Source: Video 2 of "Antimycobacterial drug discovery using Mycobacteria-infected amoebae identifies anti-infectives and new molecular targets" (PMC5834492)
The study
The authors test 168 compounds from the GlaxoSmithKline TB-set on Mycobacterium marinum, a model for M. tuberculosis, in broth and inside host cells (the amoeba Acanthamoeba castellanii and the mouse microglial line BV2).

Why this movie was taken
It is one of three time-lapse examples from the BV2 infection assay; the others show a vehicle control and another compound. BV2 cells were infected by centrifuging bacteria onto them, extracellular bacteria were washed off, and cells were kept in DMEM with serum and one TB-set compound (not named; the text gives 10 or 30 µM). Whether amikacin, used against extracellular bacteria, was present is not stated for this movie. Single panel: transmitted light (grey) shows host cells; green is GFP made by M. marinum, used as a measure of bacterial mass, although dead bacteria can stay fluorescent for a time. High-content microscope, probably widefield with a 20x objective. The printed clock runs from 0.0 to 72.0 h over 61 frames, about 1.2 h apart. No scale bar.

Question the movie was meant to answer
How do the bacterial GFP signal and the host cells change over three days with this compound?

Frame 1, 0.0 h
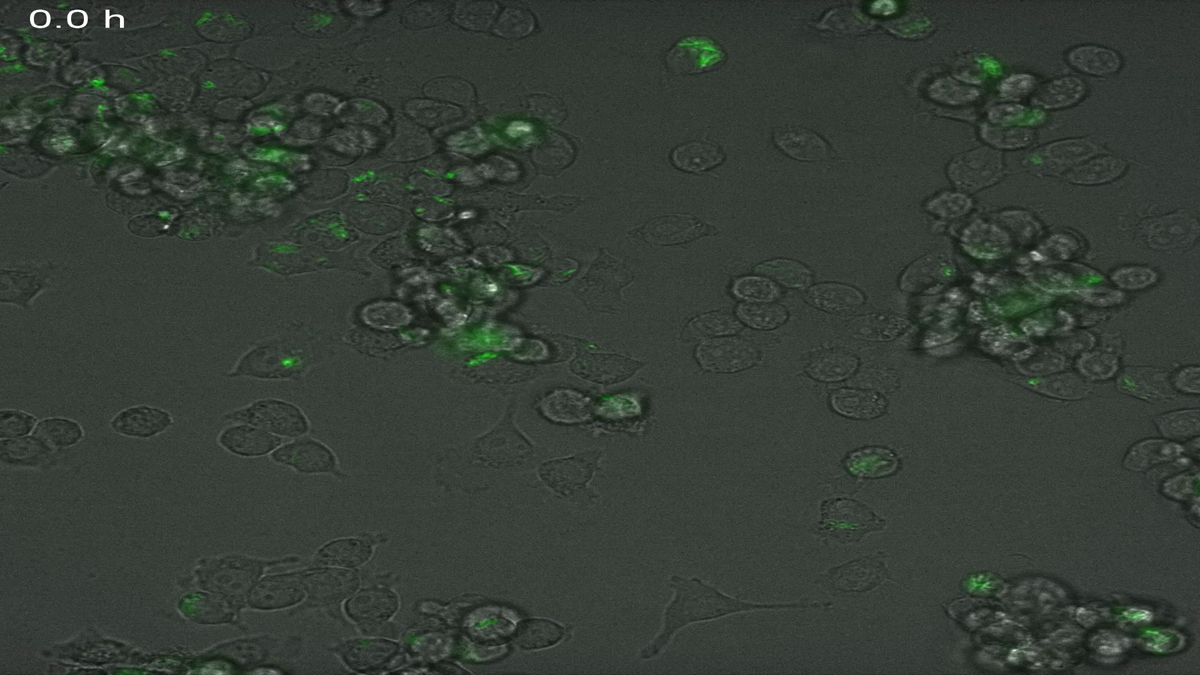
BV2 microglia are phagocytes: they engulf bacteria and normally deliver them to acidifying, degradative phagosomes. In other work, *M. marinum* stalls that maturation, damages the vacuole membrane through its ESX-1 secretion system, in BV-2 cells too (PMC12757022), reaches the cytosol, multiplies and eventually kills its host or passes to neighbours. The experiment sets this contest against one added compound, which must reach bacteria inside the host, either to act on them directly or to strengthen host killing, without poisoning the microglia. Bacterial GFP stands for bacterial mass, but a stable protein can outlast viability, so a falling signal would lag behind killing and a steady one would not prove survival.

At the start, infection is established but uneven. Many microglia carry short GFP-bearing rods or small bundles lying within their outlines, probably intracellular, though widefield imaging cannot separate engulfed from surface-bound bacteria. Other cells carry none, so there is room for both bacterial spread and growth of uninfected hosts. The heaviest loads sit in piled-up clusters, where out-of-focus cells blur the signal; the cells were infected first and then transferred to this well, so clumps may have formed while they were detached and replated. Most hosts look intact, some spread with processes and others rounded, while a few bright, shrunken bodies in the clusters may already be dying.

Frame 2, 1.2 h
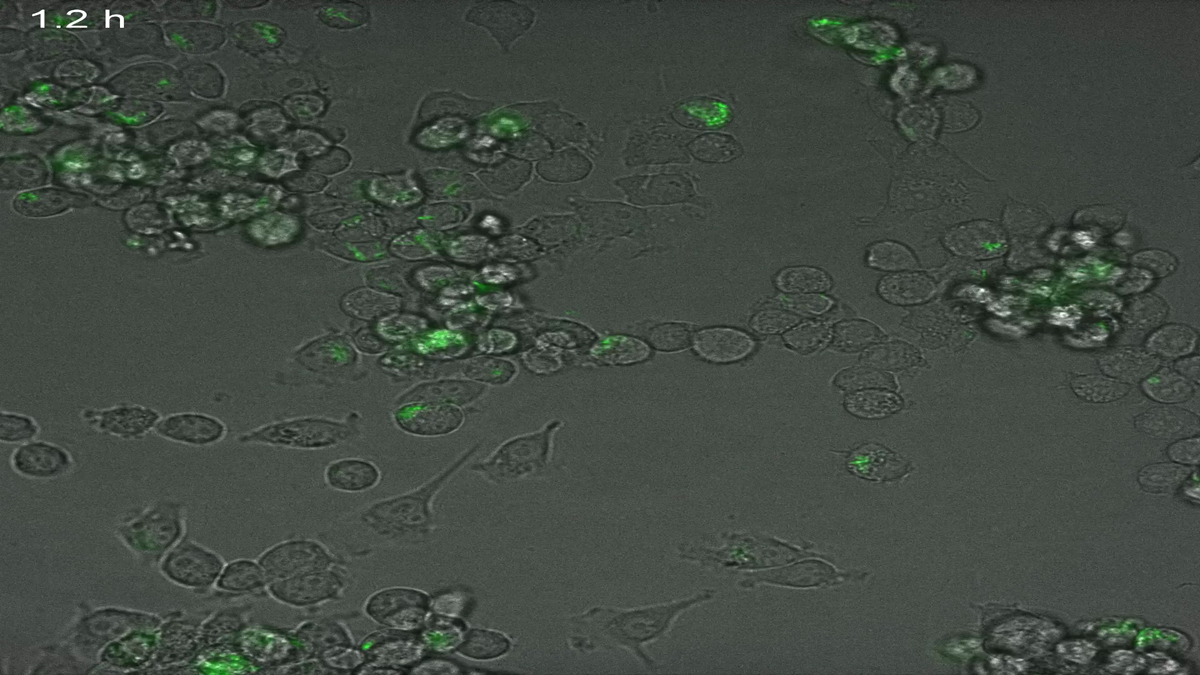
The microglia are the active partner in this first interval: they crawl, change shape and rearrange, while bacterial load stays about the same. Isolated cells extend long processes, the loose group above the right-hand cluster stretches into a chain, and others link up between clusters. This fits actin-driven motility of cells re-adhering after infection, washing and transfer to the well, and shows no rapid, general toxicity from the compound. At 1.2 h per frame, many individual cells cannot be matched with confidence.

One heavily loaded, isolated microglial cell seems to have moved with its GFP-bearing bundle still inside its outline. Such co-movement favours bacteria being engulfed or firmly attached rather than loose on the dish, and means migrating hosts can redistribute infection without bacteria changing cells. *M. marinum* takes several hours to double in other work (about 8 h, PMC3909256), so local brightening in the clusters probably reflects cells moving through focus, and neither growth nor a drug effect can be judged yet.

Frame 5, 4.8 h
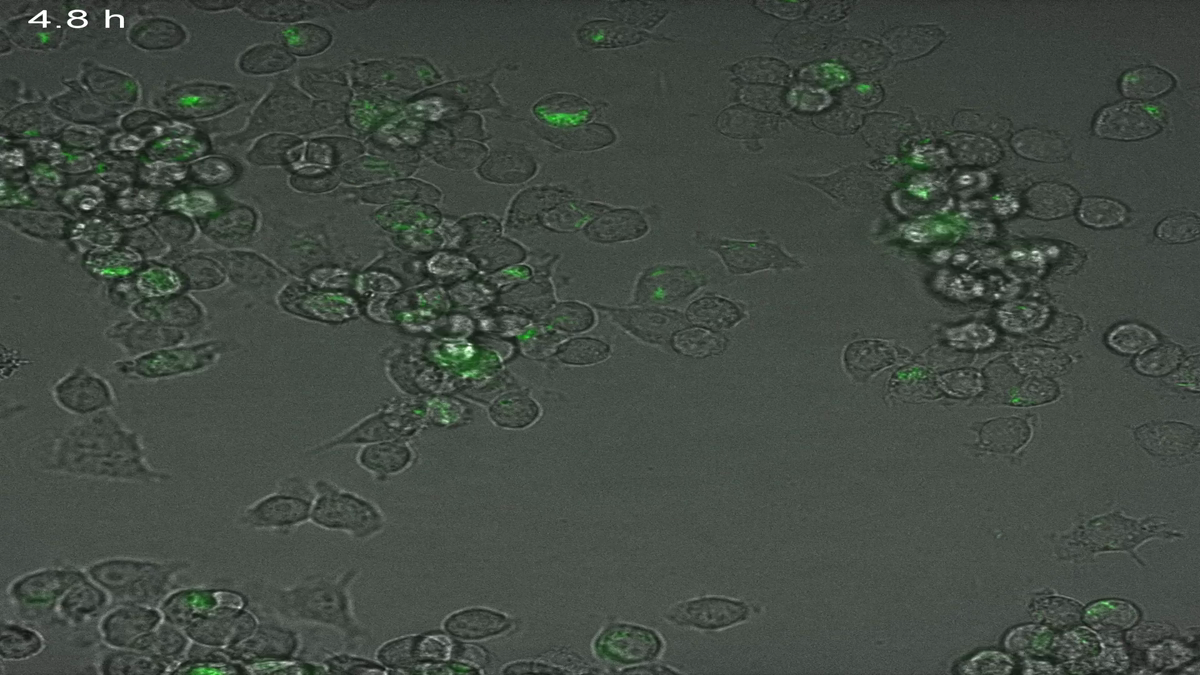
The microglia are still dominating events: they remodel their aggregates, while the bacteria show no growth. The compact pile on the right opens into an elongated column by 3.6 h, with flatter cells settling around it, and cells at the edges of the other clusters also spread onto the dish. This probably reflects adhesion to the substrate competing with cell-cell contact, and continued ruffling and spreading argue against early general toxicity.

A heavily loaded microglial cell near the top, probably the same one throughout, keeps a dense bundle of GFP-bearing bacteria whose shape changes as the host deforms. Total GFP in view slips by about 16% from the start, but bundles brighten and fade from frame to frame with cell overlap and focus, and the infected left-hand pile is sliding toward the field edge, so this is no measure of killing. Persistent GFP at under 5 h cannot distinguish drug-arrested, slowly dividing or recently killed bacteria. A granular dead-cell remnant lies against an infected cell at 2.4 h, possibly being cleared by it, but uptake is not visible.

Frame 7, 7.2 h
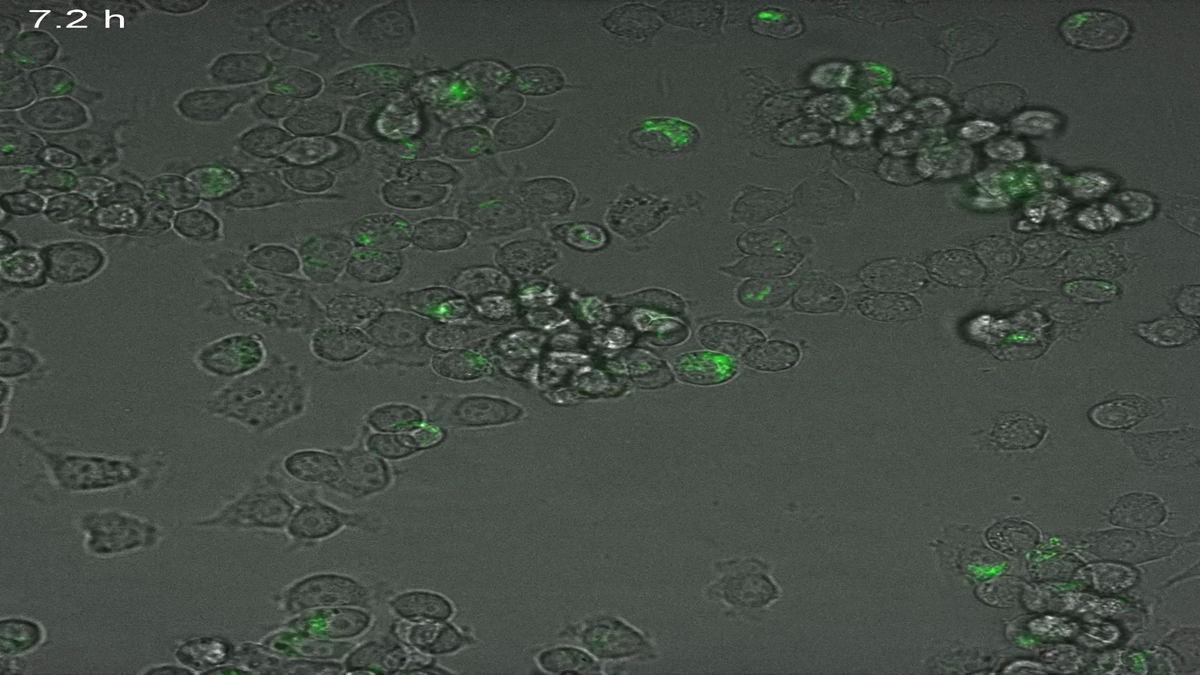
The microglia continue to redistribute themselves and their bacterial cargo, and this changes how much infection is in view. The crowded, heavily infected left-hand aggregate shrinks as it slides out past the field edge, leaving separate cells with sparse bacteria. GFP in the left third falls by more than half from the start, while the rest of the field is nearly unchanged, so a drop of about a quarter in total GFP reflects departing hosts rather than killing. The central pile instead stays compact while shifting sideways, and the right-hand column becomes a slanting chain, leaving a small refractile clump below it. Aggregation is therefore dynamic rather than simply resolving into a flat layer.

In the isolated, heavily loaded cell near the top, bacteria shift from a compact band along one side to a looser arc of distinguishable rods on another, always within the host outline. This strengthens the case for internalization; cell rotation or cytoplasmic movement around the nucleus probably repositions them, and the looser packing is not evidence of growth. The central pile loses its brightest GFP focus as a similarly loaded cell appears at its edge, so host relocation could explain the local loss. Most hosts remain intact and mobile.

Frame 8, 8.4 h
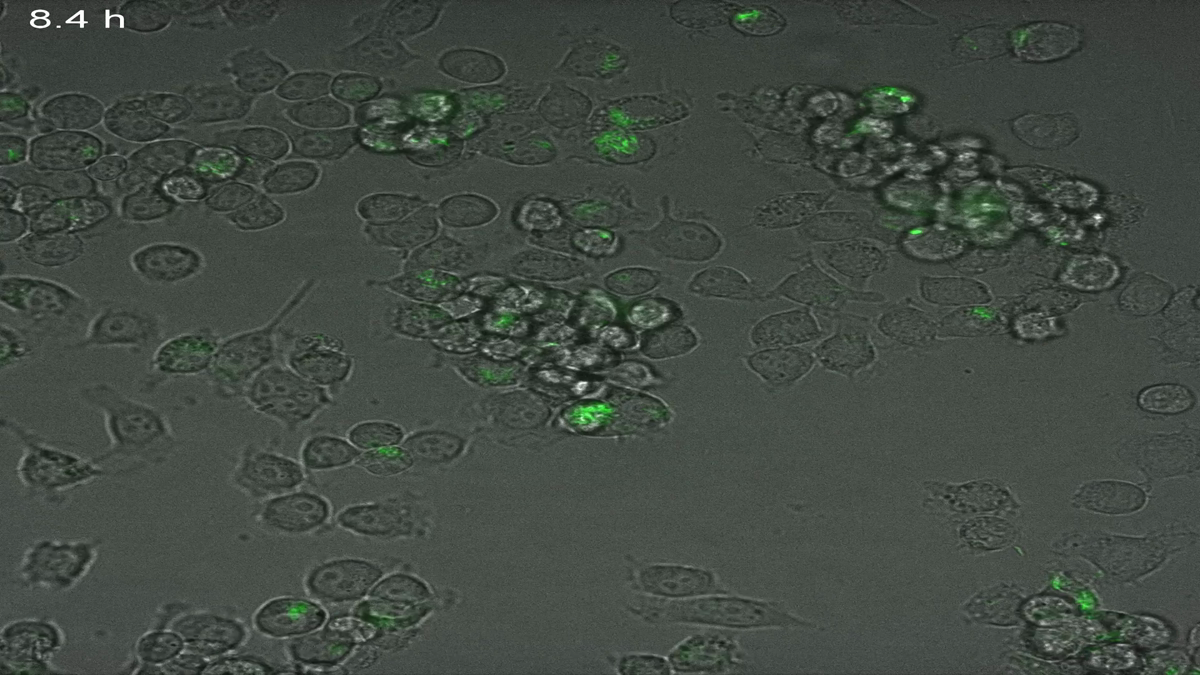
The infected microglia keep moving and making new contacts, so bacterial cargo is being rearranged between places faster than any bacterial growth could be read. The heavily loaded, formerly isolated cell near the top now probably lies against a second GFP-bearing cell, whose bacteria sit close to the shared border. Arrival of an infected neighbour, division of the loaded host or transfer of bacteria could each give this pairing, and one interval cannot decide between them.

At the lower edge of the central pile, a similarly dense bundle now fills one end of a paired profile, with only faint GFP in the other part. This could be two overlapping cells, a dividing cell, or one host taking up another; no engulfment is seen.

Near the lower-right cluster, a lone rod lies outside any clear host outline, so some bacteria may be extracellular, though a thin lamella could hide there. Elsewhere microglia extend long processes, still without general toxicity. Total GFP in view is now about a quarter below the start, almost all of it missing from the left side, where the infected pile has left the field.

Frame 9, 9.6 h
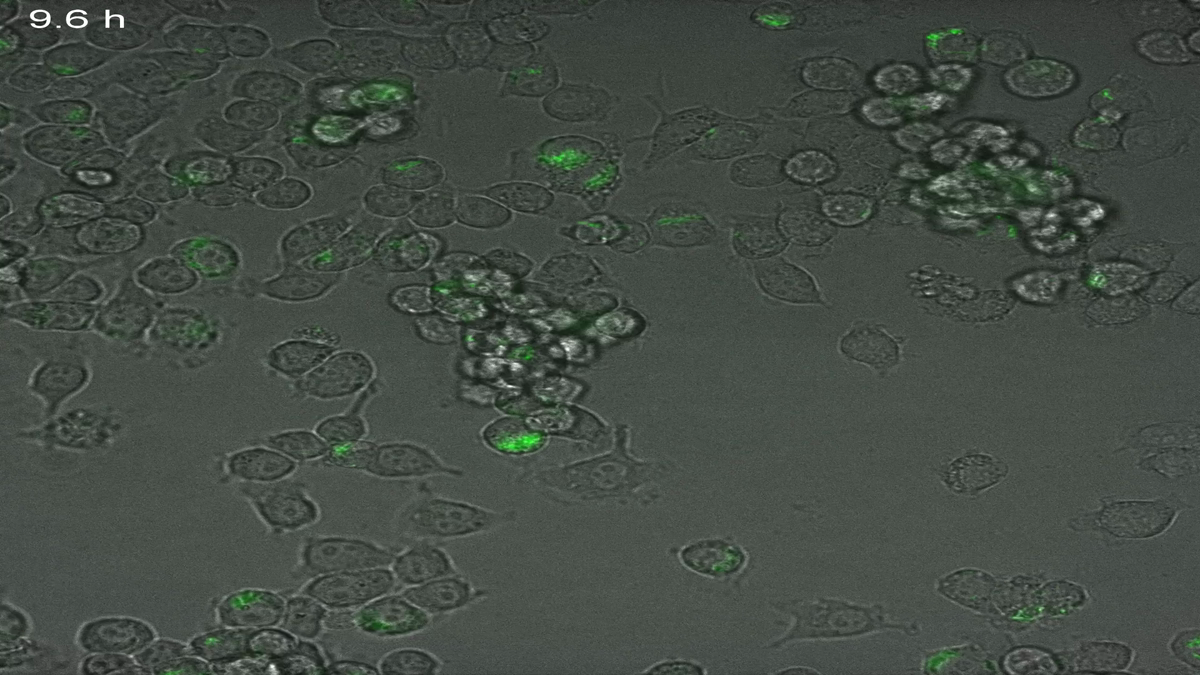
The infected microglia separate and regroup with their bacterial loads largely intact, so host movement still explains more of the GFP pattern than bacterial growth or killing. At the lower edge of the central pile, the dense bundle now fills part of one distinct rounded cell, with the fainter neighbouring profile gone from its side. That favours two cells that overlapped or were dividing, and weakens the idea of one host engulfing another.

The heavily loaded pair near the top is probably still together. One cell's bacteria lie near the shared border, the other's along its far side, so contact persists without evidence of transfer.

Total GFP is about 30% below the start, but it is rising again on the left as infected cells crawl in and falling on the right, so traffic and focus still drive it. The lower-right cluster opens out, and the lone rod is no longer identifiable; uptake, drift or movement out of focus could explain that. A strongly blebbed, granular body below the right-hand pile may be a dying microglial cell, but most hosts remain intact, which argues against widespread toxicity.

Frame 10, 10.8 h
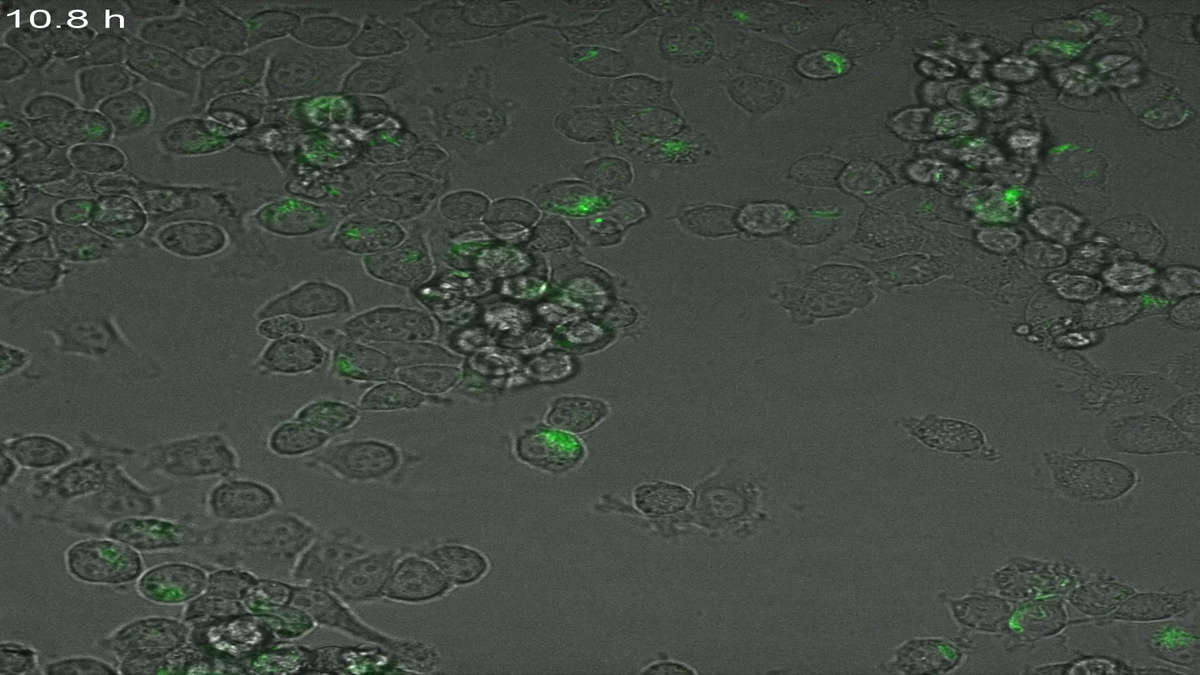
The infected microglia keep carrying their bacteria through a changing set of contacts, and total GFP in view recovers to about four fifths of its starting level. A rise this fast, after a fall, comes from infected cells entering the field or coming into focus, not from growth. The heavily loaded cell at the lower edge of the central pile has probably left it and now touches a weakly GFP-bearing neighbour. Its dense bundle has moved from the side away from the pile to the side near that neighbour, consistent with cell rotation or internal repositioning. Contact offers a route for spread, but no transfer is visible.

The heavily loaded pair near the top has probably separated: a similar cell now sits by the upper edge of the central pile, while a radiating bundle lies beside a granular profile farther up. Another starburst of rods near the lower-right corner lacks a clear host outline. Such bundles could be extracellular clumps, bacteria in very flat hosts, or remnants of a lysed host; bacterial cording alone could also produce the shape. The blebbed body below the right-hand pile cannot be traced, so its fate is unknown. Most microglia remain intact.

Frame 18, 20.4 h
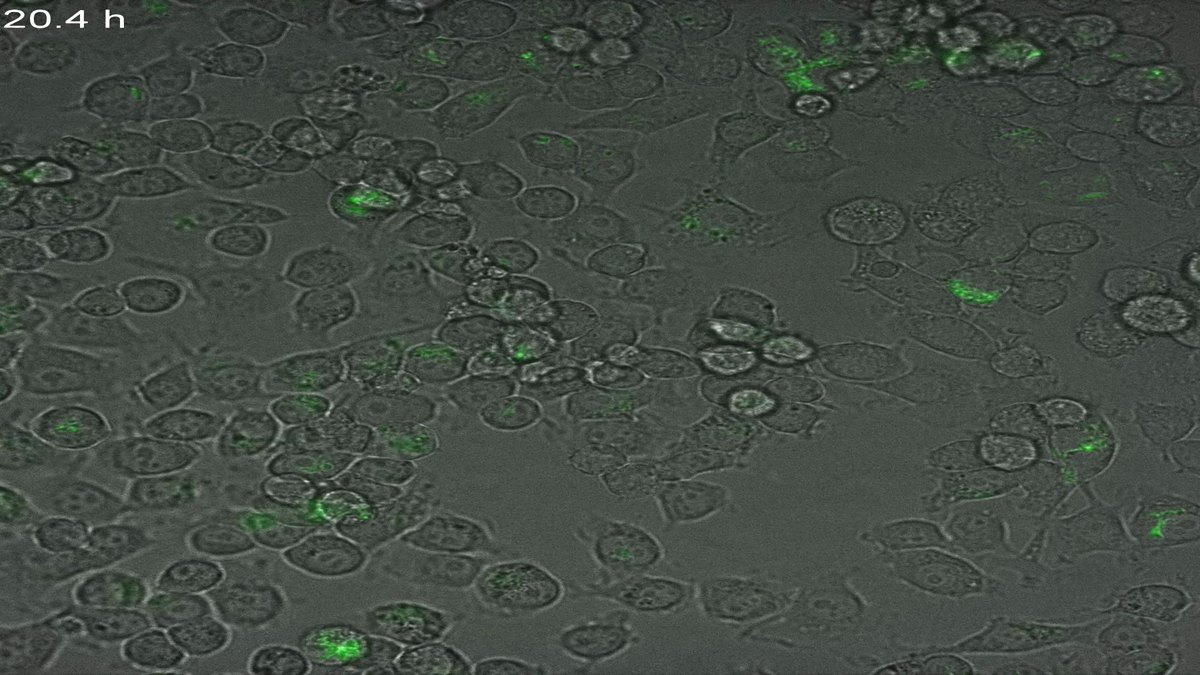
The microglia spread out of their piles and probably proliferate, while their bacteria show no comparable expansion. The central pile is still regrouping at 15.6 h, then loosens sharply, leaving small clumps among flatter cells by 20.4 h. Cells now occupy more than four fifths of the field, against roughly half at the start. Dispersal and immigration contribute, but cell division is likely too, although no division can be followed. This gain argues against strong host toxicity, despite a few vesiculated or granular, possibly dying cells.

Two heavily loaded microglia meet beside the central pile at about 15.6 h and lie apart again at 16.8 h, each with a dense GFP bundle. Contact therefore need not empty one host into another, although transfer of a few rods would be missed.

Many other cells hold only faint or sparse rods. Total GFP returns almost to its starting level at 12.0 h as infected cells enter, then settles about a quarter below it. In vehicle-treated cells the same signal doubles over the first 20 h, so bacteria here are growing less than they can in this host. With cells entering and leaving the field, this fits restriction but does not establish killing.

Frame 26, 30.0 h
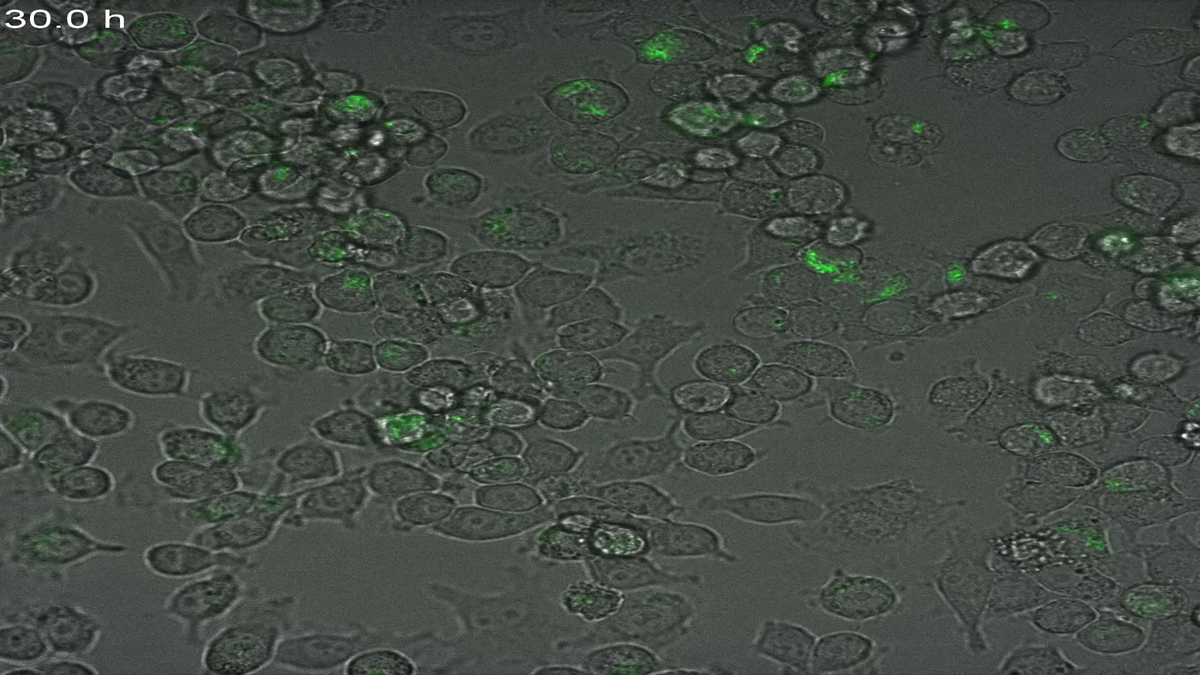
The microglia remain a living, shifting population, while their bacteria stay restricted, with no sustained rise in overall GFP by 30 h. Cells regroup into a crowded upper-left pile, and bare dish reopens at the lower left and upper right, yet cells still cover more than four fifths of the field. The earlier gain in coverage has therefore held, which keeps proliferation likely, though migration alone can change local density.

Bacterial load stays uneven: a few microglia or dense bundles carry most GFP, beside many hosts with faint or no signal. On the right, rods fill a rounded cell at 21.6 h, and smaller groups lie among flat cells at 24 h. Host division could partition bacteria this way, but flattening or movement of other infected cells could too.

On the lower left, a GFP bundle is surrounded by a burst of refractile granules at 26.4 h, and by 27.6 h a rounded cell there holds dense GFP and refractile material. A neighbour may have taken up an infected remnant, or a blebbing host may have rounded up; no uptake is seen. Other granular bodies, some with GFP, suggest scattered host death without a spreading focus of lysis. Persistent GFP cannot show viability, so stasis and growth balanced by killing or export both remain possible.

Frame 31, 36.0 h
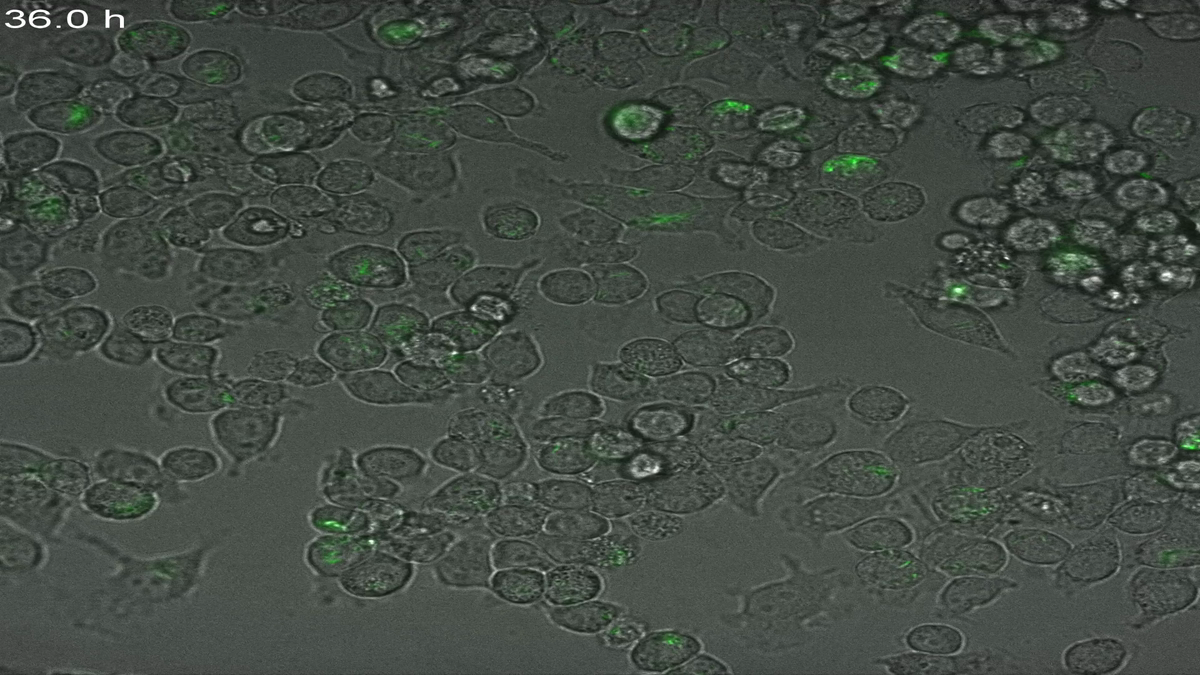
The microglia re-form their aggregates while bacterial load still shows no sustained rise. The upper-left pile loosens between 32.4 and 34.8 h, leaving a few refractile bodies among flatter cells, as a small right-hand group grows into a large mound by 36 h. Convergence of motile cells probably explains most of this, since a few hours is too short for division alone.

Inside the mound, a rounded host keeps a hazy GFP load while small refractile bodies gather nearby. At its edge, a coarsely granular cell, probably dying, appears beside a compact GFP focus. Infection-driven death or clustering around debris is possible, but most neighbours look intact and the order of events is unclear.

Left of the mound, probably one host holds its rods as a one-sided crescent from 33.6 to 36 h, without filling up. On the left, another cell holds a refractile body in a clear vacuole, suggesting engulfed debris and continued phagocytic activity, though uptake was not seen. Restricted bacterial growth remains the better reading; killing remains unproven.

